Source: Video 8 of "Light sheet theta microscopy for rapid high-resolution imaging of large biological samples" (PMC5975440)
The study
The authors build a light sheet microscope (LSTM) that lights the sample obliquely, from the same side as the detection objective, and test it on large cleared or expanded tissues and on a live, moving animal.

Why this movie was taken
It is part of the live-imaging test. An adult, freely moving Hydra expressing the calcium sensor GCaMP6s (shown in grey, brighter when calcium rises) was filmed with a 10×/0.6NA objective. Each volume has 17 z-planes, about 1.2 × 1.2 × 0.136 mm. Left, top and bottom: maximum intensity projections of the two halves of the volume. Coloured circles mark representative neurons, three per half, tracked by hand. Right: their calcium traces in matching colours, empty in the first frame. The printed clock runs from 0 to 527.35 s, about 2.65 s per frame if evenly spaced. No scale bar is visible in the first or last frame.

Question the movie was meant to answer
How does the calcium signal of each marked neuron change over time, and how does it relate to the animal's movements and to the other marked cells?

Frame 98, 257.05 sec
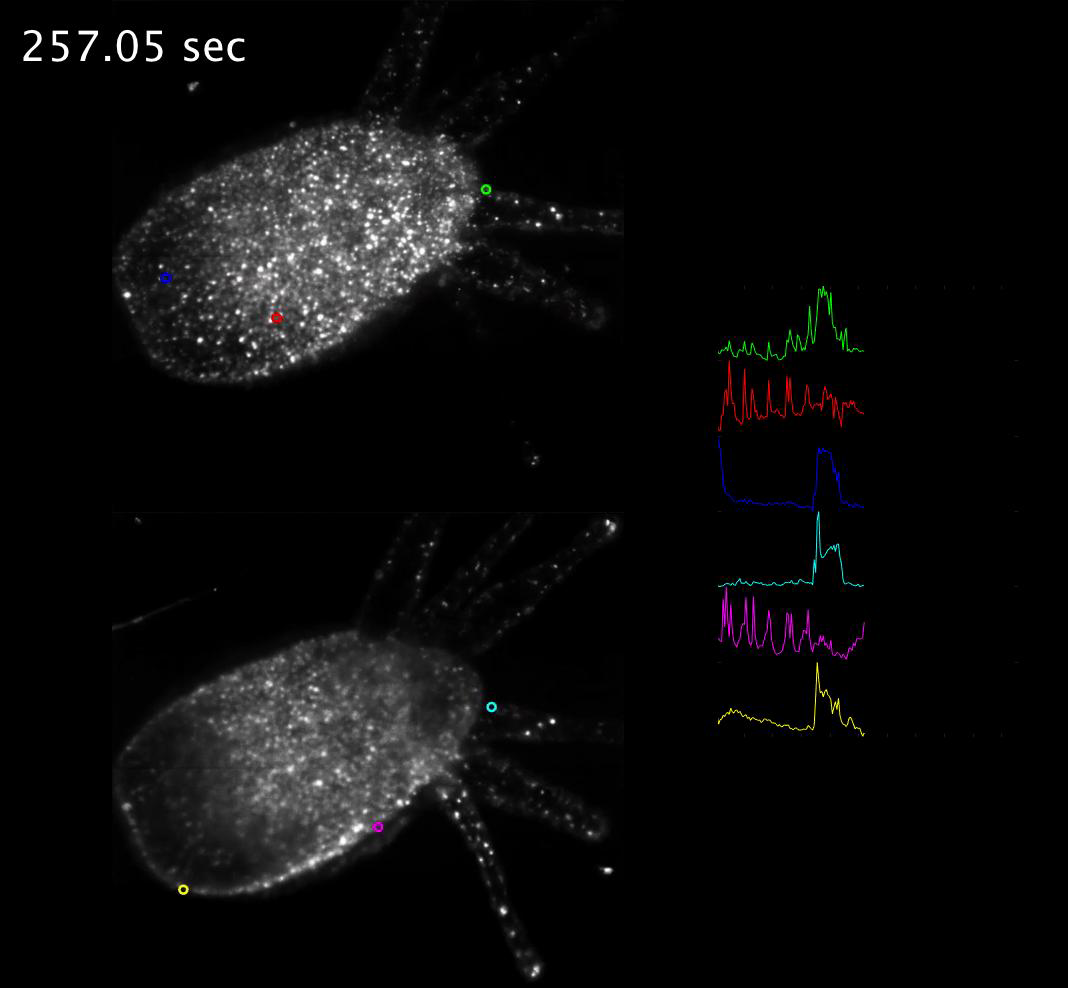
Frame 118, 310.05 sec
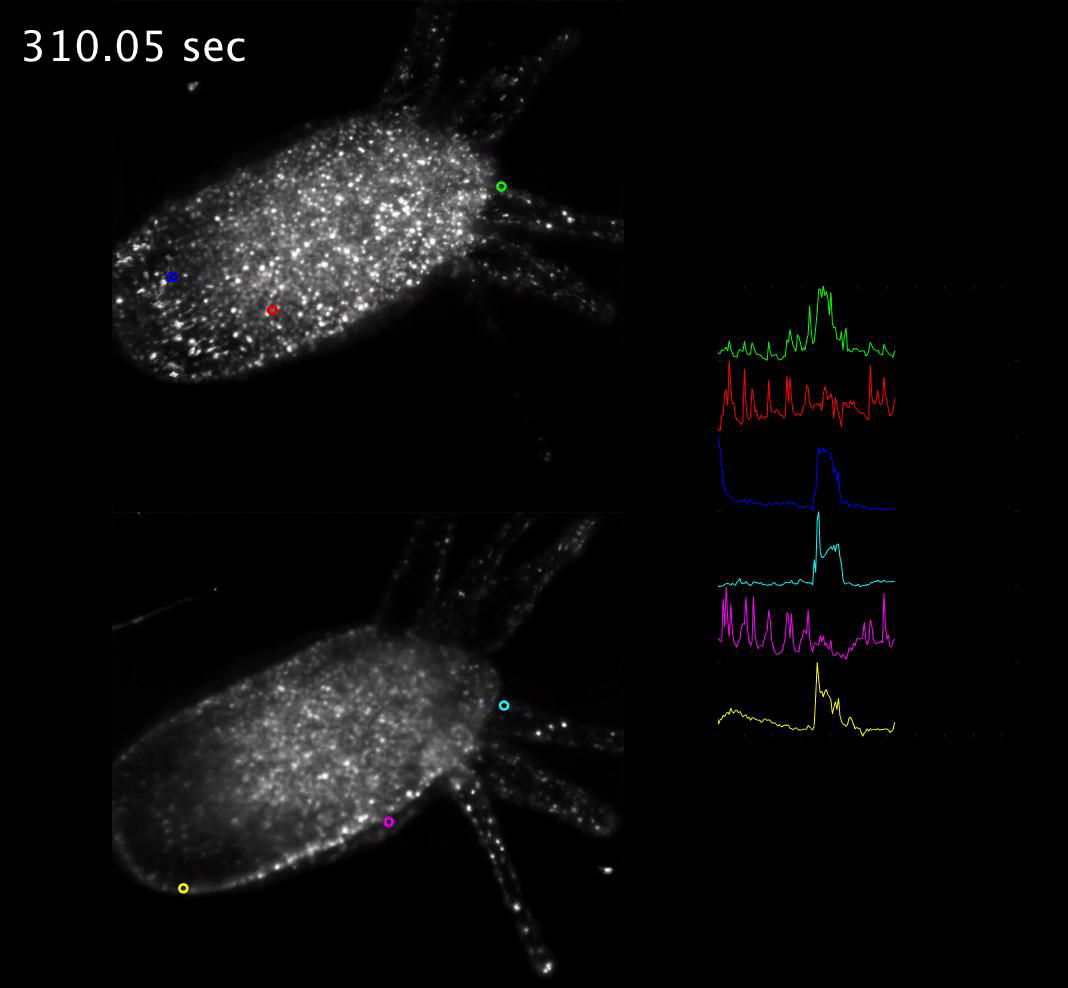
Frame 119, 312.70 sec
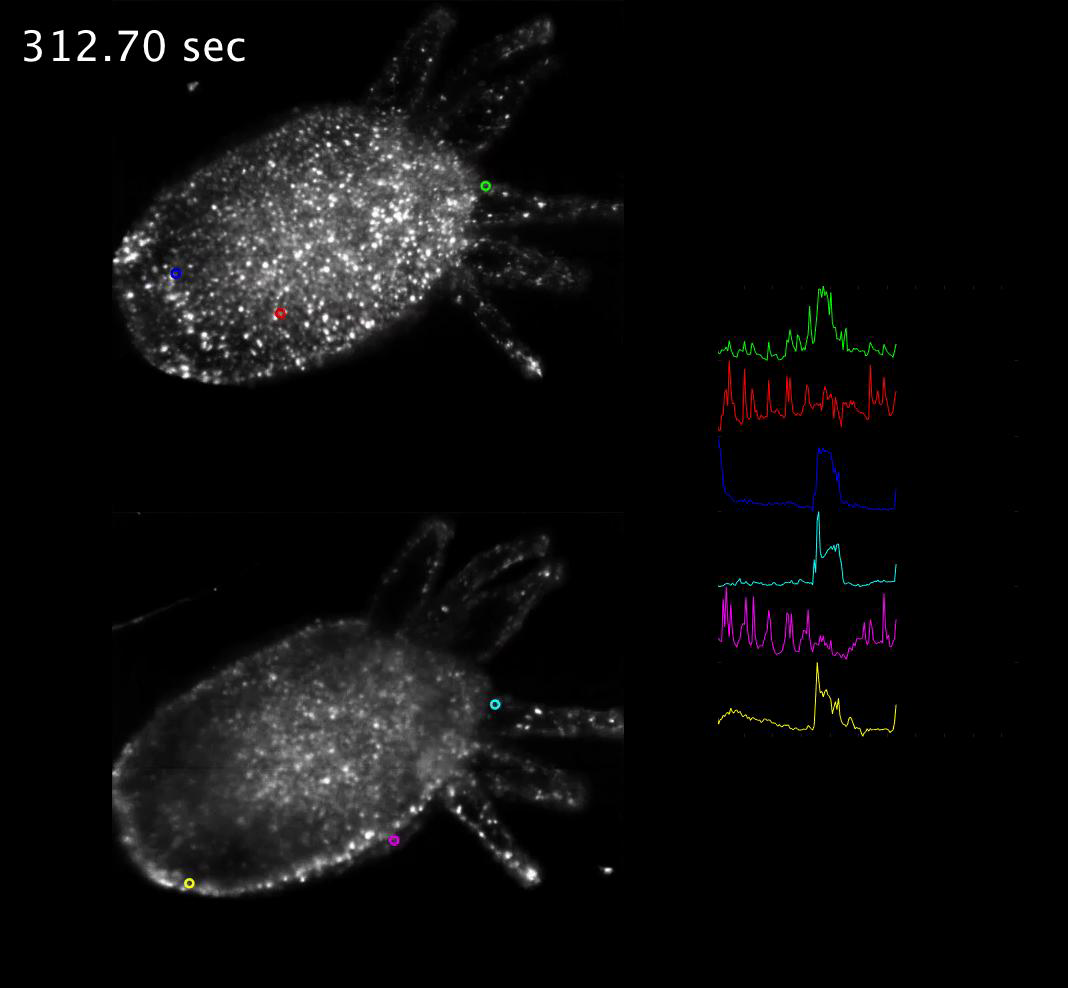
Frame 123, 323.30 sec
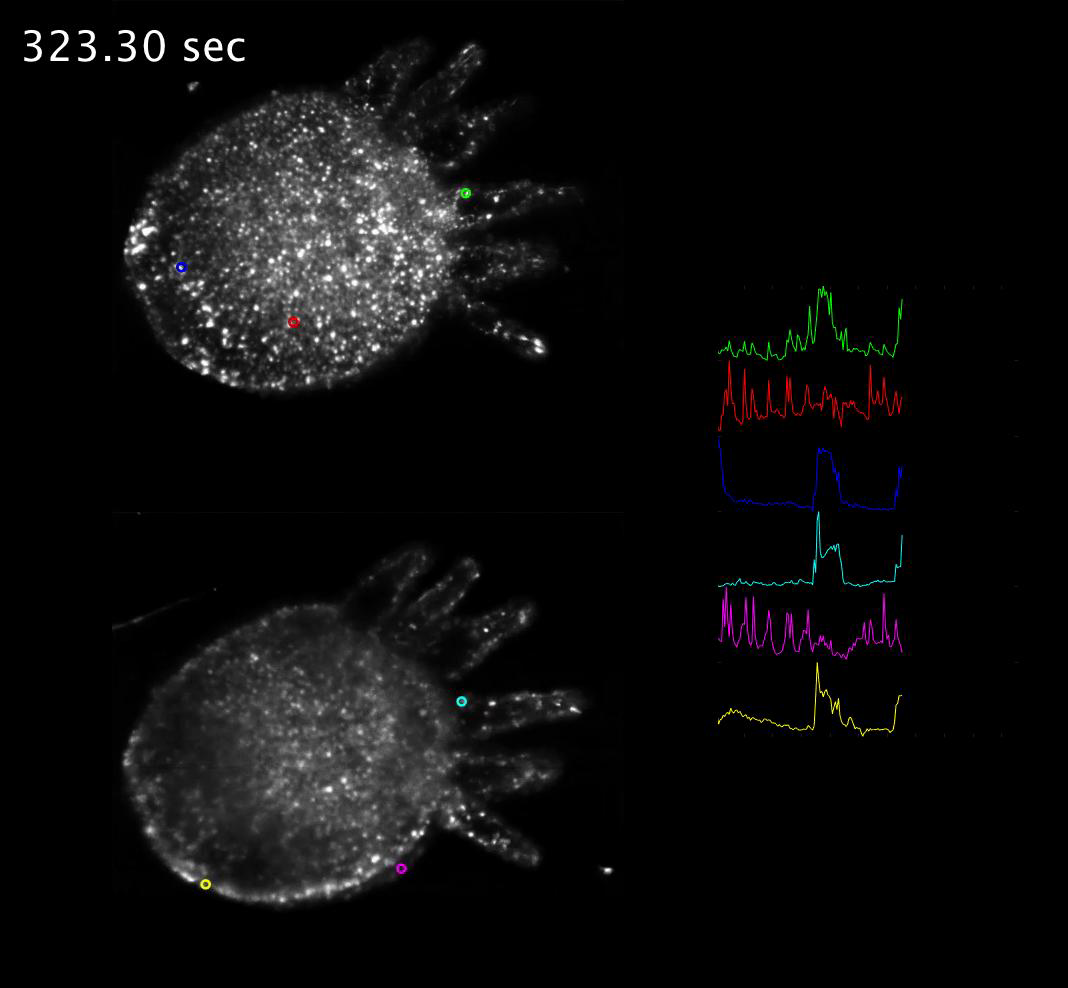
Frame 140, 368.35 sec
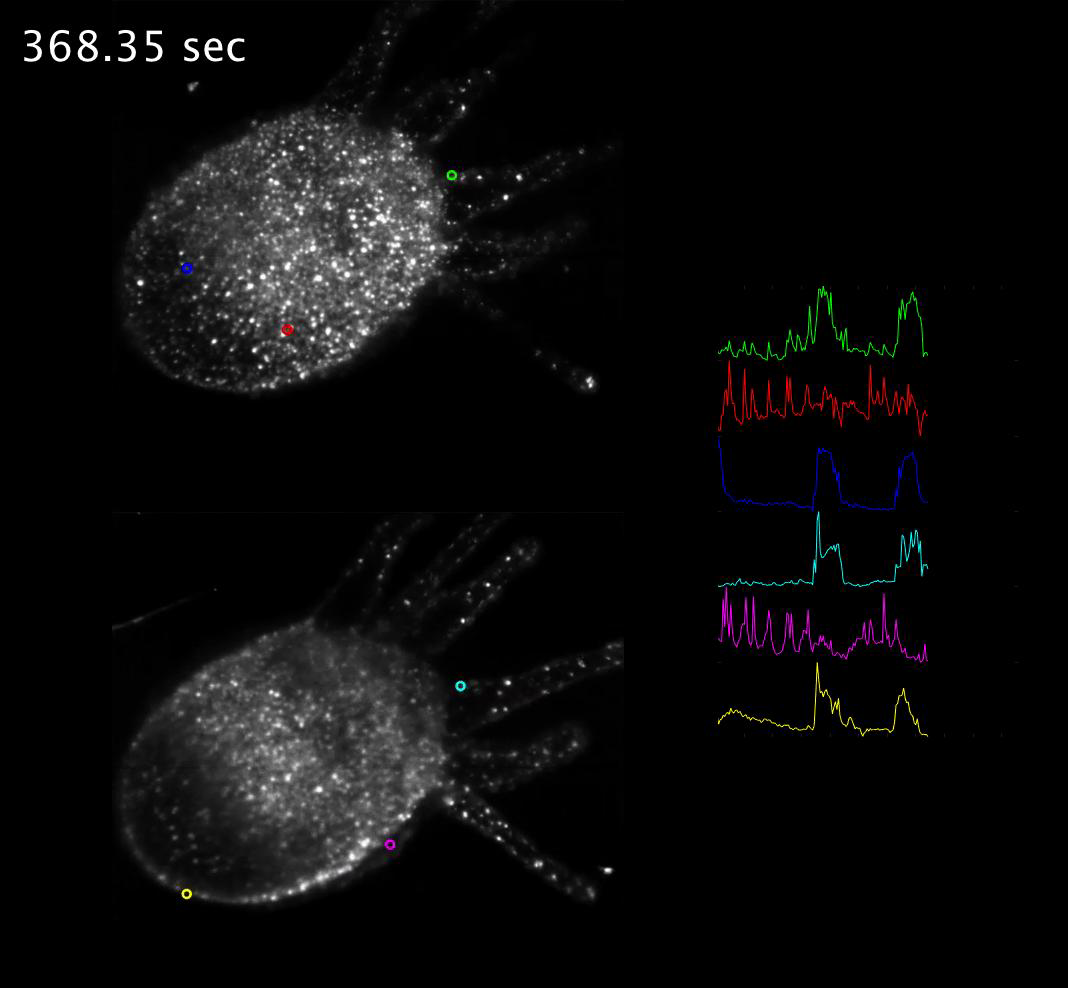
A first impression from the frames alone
A tentacle may also lead the aboral flash at the second contraction, and not the tentacle that leads the third. Frames: at 310 s one upper tentacle in the second half-volume looks thicker and brighter, while the aboral wall and column in that same half are still dark and unmoved; the aboral flash is only in the first half. The earlier notes credited an oral lead only to the third onset. If the second half is scanned first, which is inferred, this tentacle was active before the aboral belt. Inference: bursts could start from different tentacles on different occasions. Earlier work cited in the notes allows tentacle-base neurons to fire before the body circuit.

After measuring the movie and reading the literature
Tentacle twitch before a Hydra body contraction
Before one of three Hydra contractions examined in full, one upper tentacle began to shorten about one image volume ahead of the body, but its tracked cells did not consistently brighten and tentacles moved often without a contraction, so a trigger is not shown.

What cannot be tested comes first: single planes are not available, so neither the order of calcium rises within a volume nor any cause can be settled.

A Hydra's longitudinal contraction is driven by a nerve circuit along body and foot, while tentacles also contract alone. The first reader saw one upper tentacle thickened and brightened at 310 s as the aboral cells flashed, and asked whether tentacles start bursts.

The sight is real at this one onset. In frame 118 aboral cells flash only in the first half-volume; in the second the body is still but the upper-right tentacle is shortened and streaked. Four of 14 onsets in the hour-long recording were sampled with the top changed and the bottom still, none the other way, so I infer that the bottom half is scanned first. The lead does not rest on this: two of two distal cells had already moved 12-14 pixels between frames 116 and 117, while both aboral halves were flat. The neighbouring upper tentacle region changed slightly too.

A calcium rise is not established. From 116 to 117 the peak of none of four tracked cells rose by more than 2%. Against this, windowed sums of two of four rose by 7% and 20%, and mean brightness in the tentacle mask rose while its area fell. Compaction and depth shifts could give this, but I could not separate them from a modest rise.

A trigger is not established either. Some tentacle exceeds z=3 in 22 of 96 quiet frames, and equal changes of this tentacle at frames 27 and 44 led to no contraction. Yet two of three main-movie onsets have a tentacle change one volume earlier, by different tentacles; chance gives this about 9-26% of the time depending on threshold. Across 14 onsets in Video 7, the same animal, tentacle change just before onset ranked 0.52 locally, with four at the top against 2, 7, 2 and 2 for placebo intervals. A cruder pooled comparison had favoured a lead at 11 of 14. Sampling every 8 s could miss a one-volume lead.

The source paper's Fig. 7 plots six marked cells and reports no tentacle order. The nearest paper opened, PMC8144215, has tentacle-base and neck neurons firing before the body under blue light, and the foot alone firing first in bursts; PMC8324302 has tentacle pulses separate from bursts. Left as new is the timing of one tentacle at one onset.

I judge it an ordinary tentacle retraction that preceded a contraction (about 70%, inferred), with triggering by varying tentacles at about 10%.

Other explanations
(1) Oral-first ignition from varying tentacles, about 10%. For: 2 of 3 onsets in the main movie, with different tentacles; PMC8144215 found tentacle-base and neck neurons excited first at body contraction, favoured by intense blue light. Against: no consistent cell brightening at 117, high base rate, 14-onset rank 0.52; the same paper found the foot circuit alone firing at the first spike of bursts.
(2) Weak foot or body activity before 118, missed by projections at 2.65 s, or a common drive to tentacle and foot, about 15%. Not testable here.
(3) Scan order or depth shift alone, about 5%. Scan order can produce the half-split at 118 but not the jump at 117. Four sampled onset volumes (118, 178, 1009, 1177) show first-half change with a still second half and none of the 14 onsets shows the reverse (aboral change 7.0/2.9, 11.5/1.5, 13.9/2.8, 5.6/1.4). I infer that the bottom half is scanned first. A depth shift may explain some brightness, not the shortening of position in both halves.

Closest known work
PMC8144215 (passages opened), nearest: tentacle-base and neck neurons excited before the body circuit at contraction onset, more easily in intense blue light; the foot circuit alone fires at the first spike of bursts. Same: regional order at onset. Differs: cells at the base and neck, not shortening of a tentacle shaft; the tentacle neuron subset could not be imaged there.
PMC8324302 (passages opened): tentacle-region muscle calcium during tentacle pulses, separate from whole-body contraction bursts. Same: tentacle events without bursts. Differs: muscle line; no single-tentacle timing before a burst in the passages read.
PMC7452734 (passages opened): contraction bursts and their neurons; no tentacle order in the passages returned.
Dupre and Yuste 2017 was not available under the id tried and was not read.
Left as new: only the timing of one tentacle at one onset, without an established cause.

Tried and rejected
A first Video 7 ranking against pooled quiet frames favoured a lead: UR/UM percentile 0.9 or more before 11 of 14 onsets (my earlier draft said 12, a miscount). I set it aside because the pool includes long still periods. With local baselines the UR/UM mean rank is 0.49, with 4 of 14 at the top. That test is itself weak: baselines hold 3-13 intervals, the KS p for the maximum is 0.083, and one of the four top onsets (391) has body movement already in its pre-onset frame (388, second-half aboral change 6.9). For onset 2 itself the UR/UM rank is 1.00 but of only 3 baseline intervals, and the all-tentacle rank is 0.33. Four top ranks of 14 exceed three placebo lags (2 each) but not the fourth (7).
The UR kymograph was usable only in frames 85-118, as the tentacle leaves the swath. Splices or repeated frames: no zero frame difference in the main movie. Positive control: the contractions give aboral z of about 45 or more.

